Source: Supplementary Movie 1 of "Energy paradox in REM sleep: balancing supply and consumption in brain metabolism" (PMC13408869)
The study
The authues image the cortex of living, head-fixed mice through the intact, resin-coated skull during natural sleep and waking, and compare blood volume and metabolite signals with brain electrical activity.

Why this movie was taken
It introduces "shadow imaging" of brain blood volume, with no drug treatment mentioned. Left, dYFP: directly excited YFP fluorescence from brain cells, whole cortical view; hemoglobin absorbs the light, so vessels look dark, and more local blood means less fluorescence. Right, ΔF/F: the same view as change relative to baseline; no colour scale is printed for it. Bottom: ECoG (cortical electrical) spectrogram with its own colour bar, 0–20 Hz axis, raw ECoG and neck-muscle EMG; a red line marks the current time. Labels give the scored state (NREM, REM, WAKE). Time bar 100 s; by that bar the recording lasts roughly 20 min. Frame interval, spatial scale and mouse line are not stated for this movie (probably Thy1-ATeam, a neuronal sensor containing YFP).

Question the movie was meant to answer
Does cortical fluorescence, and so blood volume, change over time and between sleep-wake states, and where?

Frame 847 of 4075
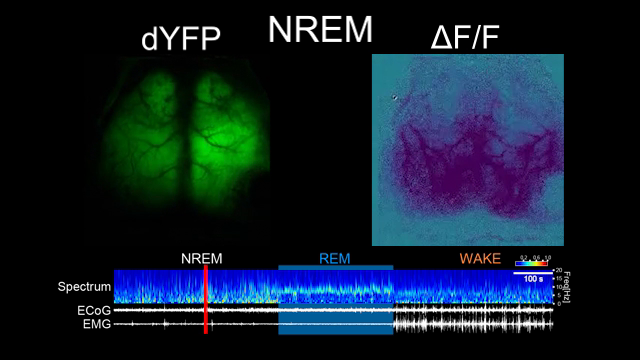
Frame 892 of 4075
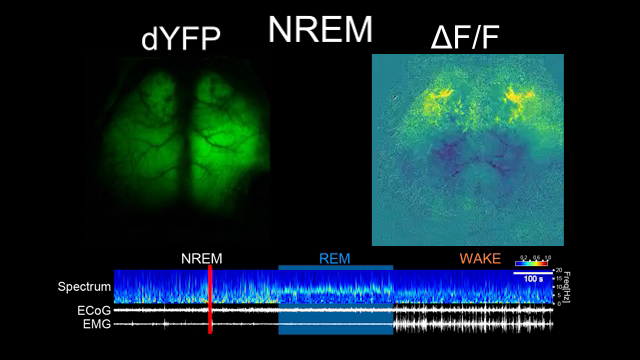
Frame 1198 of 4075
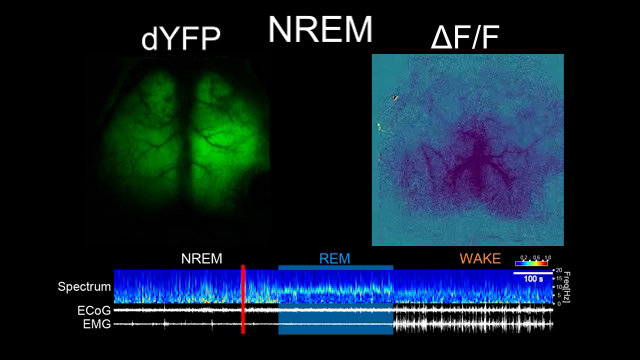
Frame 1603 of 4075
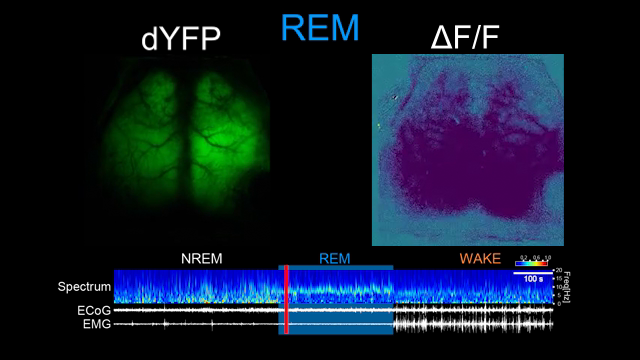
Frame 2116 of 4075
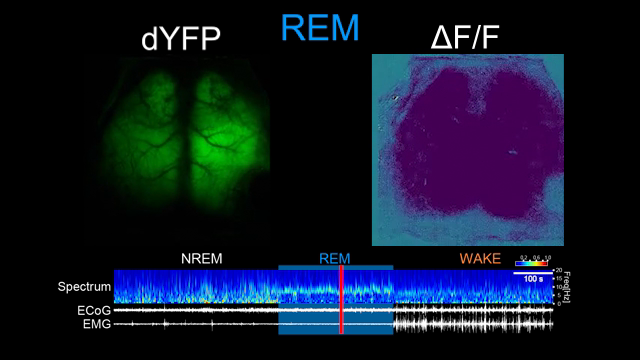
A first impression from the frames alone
Filling before REM and filling in REM occupy different territories, as if two vascular processes hand over. Frames: at 1395, late in NREM, extra blood lies in the midline, its converging vessels and fronto-lateral to mid-cortical tissue, while posterior tissue is nearly spared. At 1511, just after the REM label, fronto-lateral tissue has eased toward baseline, the large vessels stay dark, and new filling sits in posterior-medial cortex. By 1603 that filling has covered nearly everything. The early filling is therefore not simply a weak start of the REM pattern: tissue partly empties in front as the posterior front begins. Established: in sleeping mice arteries begin dilating in the intermediate state before REM (PMC9941497). Inference: an early phase, perhaps from declining noradrenergic tone with passive venous filling, may give way to a second, posterior drive such as local activity linked to theta or cholinergic input. Three key frames from one transition could instead sample ordinary vasomotion on top of one ramp.

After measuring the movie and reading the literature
Blood shifts backward as REM sleep begins
In 2 of 4 filmed passages into REM sleep, the extra blood in the mouse's side-middle cortex briefly eased just as the back of the cortex filled, before blood rose across the whole cortex.

Tests that fell short come first. The handover appears in 2 of 4 transitions: Movies 1 and 4. Movie 5 shows none (no area losing blood) and Movie 2 is within ordinary fluctuation. No average over many transitions, neural map or transmitter sensor is available, so cause is untested.

As a mouse passes from NREM into REM sleep its cortex fills with blood, which dims the fluorescence. In Movie 1, about 45 s before the REM label, every region had dimmed and then held nearly steady: middle cortex by 6-8%, posterior by 3-5%, frontal by 3-4%, midline sinus by about 13%. Posterior cortex was therefore not spared, as the first reader thought. Within about 4 s around the label mid-lateral cortex brightened by 2.3-3.0 points on both sides, and posterior cortex dimmed by 2.6-4.5. Frontal easing was small and the sinus did not change. The signs held when the regions were moved (200 of 200). The large rise began 15-18 s after the label, reaching half-height at 17 s in the back and 35 s in the front.

Elsewhere in this recording no step in the same direction exceeded 1.5% in both regions, although ten sampled frames exceeded 0.5% and one reverse step exceeded 1.5%. The closest NREM match had half the strength. Delay alone cannot make a region reverse, yet one shared pattern carries 95-96% of the variance, so 'two processes' claims more than is seen.

Movie 4 shows the same arrangement clearly: a mid-lateral patch loses blood as the back gains.

The paper already reports a near-simultaneous pre-REM step and REM filling that starts in retrosplenial cortex and reaches the front about 15 s later. Its Fig. 2a-b even plots a front tile moving opposite to the back early in REM, without comment. What remains new is narrow: a mid-lateral easing at the REM label.

The likeliest cause, by inference, is that vessels follow a known switch of cortical activity from somatosensory in NREM to retrosplenial/visual in REM (PMC9653484). Against this, delta falls slightly after the vascular switch, and the paper's fast barrel-cortex motifs increase in REM. An ordinary vasomotor wave falling at onset is nearly as likely. The noradrenergic-then-cholinergic handover is untested; theta was already raised and did not step.

The deciding check uses the authors' existing data: across their 15 or more episodes, does somatosensory blood volume dip in the first 10 s of REM? If the aligned average shows no dip, this was vasomotion.

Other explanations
1. An ordinary fast vasomotor wave landing at REM onset, about 40%. For: only 2 of 4 transitions; smaller opposite steps occur at other times (10 sampled frames at >0.5%); NREM waves run front to back; posterior events at frames 848 and 1198 look similar. Against: twice the strength of the best other match in Movie 1, and the posterior gain persists into the ramp.

2. One ramp with regional delays, about 5% for Movie 1, but adequate for Movie 5. For: one mode carries 95-96% of variance. Against in Movie 1: mid-lateral cortex reverses by 2-3 points, which a delay cannot give.

3. Separate modulatory drives (noradrenaline fall and passive venous filling, then acetylcholine/theta), about 5% as specifically stated. For: the authors consider noradrenaline and acetylcholine. Against: nothing here measures them; theta is already raised before the label and does not step at the switch.

4. Display, movement or illumination artefact, under 5%. Against: raw unsaturated signal, bilateral, opposite signs, stable sinus, unaffected by moving the regions.

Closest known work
PMC13408869 (source; passages and figures opened) is nearest: same two phases and posterior lead; Fig. 2a-b plots a front-back opposition without comment. Left as new: mid-lateral easing timed to the REM label, in 2 of 4 transitions.
PMC9653484 (passages opened): calcium; somatosensory active in NREM, retrosplenial/visual in REM, REM-like pattern growing in the 20 s before REM. Similar map and timing, but neural.
PMC9941497 (passages opened): arteries across NREM, intermediate and REM sleep in somatosensory cortex; no cortex-wide map.
PMC7758068 (passages opened): somatosensory arterioles on average about 20% to 40% dilated across NREM-REM over about a minute; no easing in the passages read, which counts mildly against a general effect.
PMC9705305 (passages opened): rat ultrasound; retrosplenial and visual strong, somatosensory near wake level in REM; no onset switch in the passages read.
PMC6299136 (passages opened): vascular surges in REM; different events.

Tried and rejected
Could not be run: average of many transitions, neural map, noradrenaline/acetylcholine; none is in the material. Run and against the reading: Movie 5 shows no easing; Movie 2 not distinguishable from NREM; theta does not step at the switch (coarse readout, 2.6 s per pixel, from colours); one mode holds 95-96% of variance; small opposite steps and one reverse step >1.5% (frame 687) occur elsewhere. Run and for it: raw dYFP instead of the saturating ΔF/F panel, region shifting, projection on all other sampled frames. Automatic scale-bar detection in Movies 4/5 failed or disagreed, so their times stay in file frames.

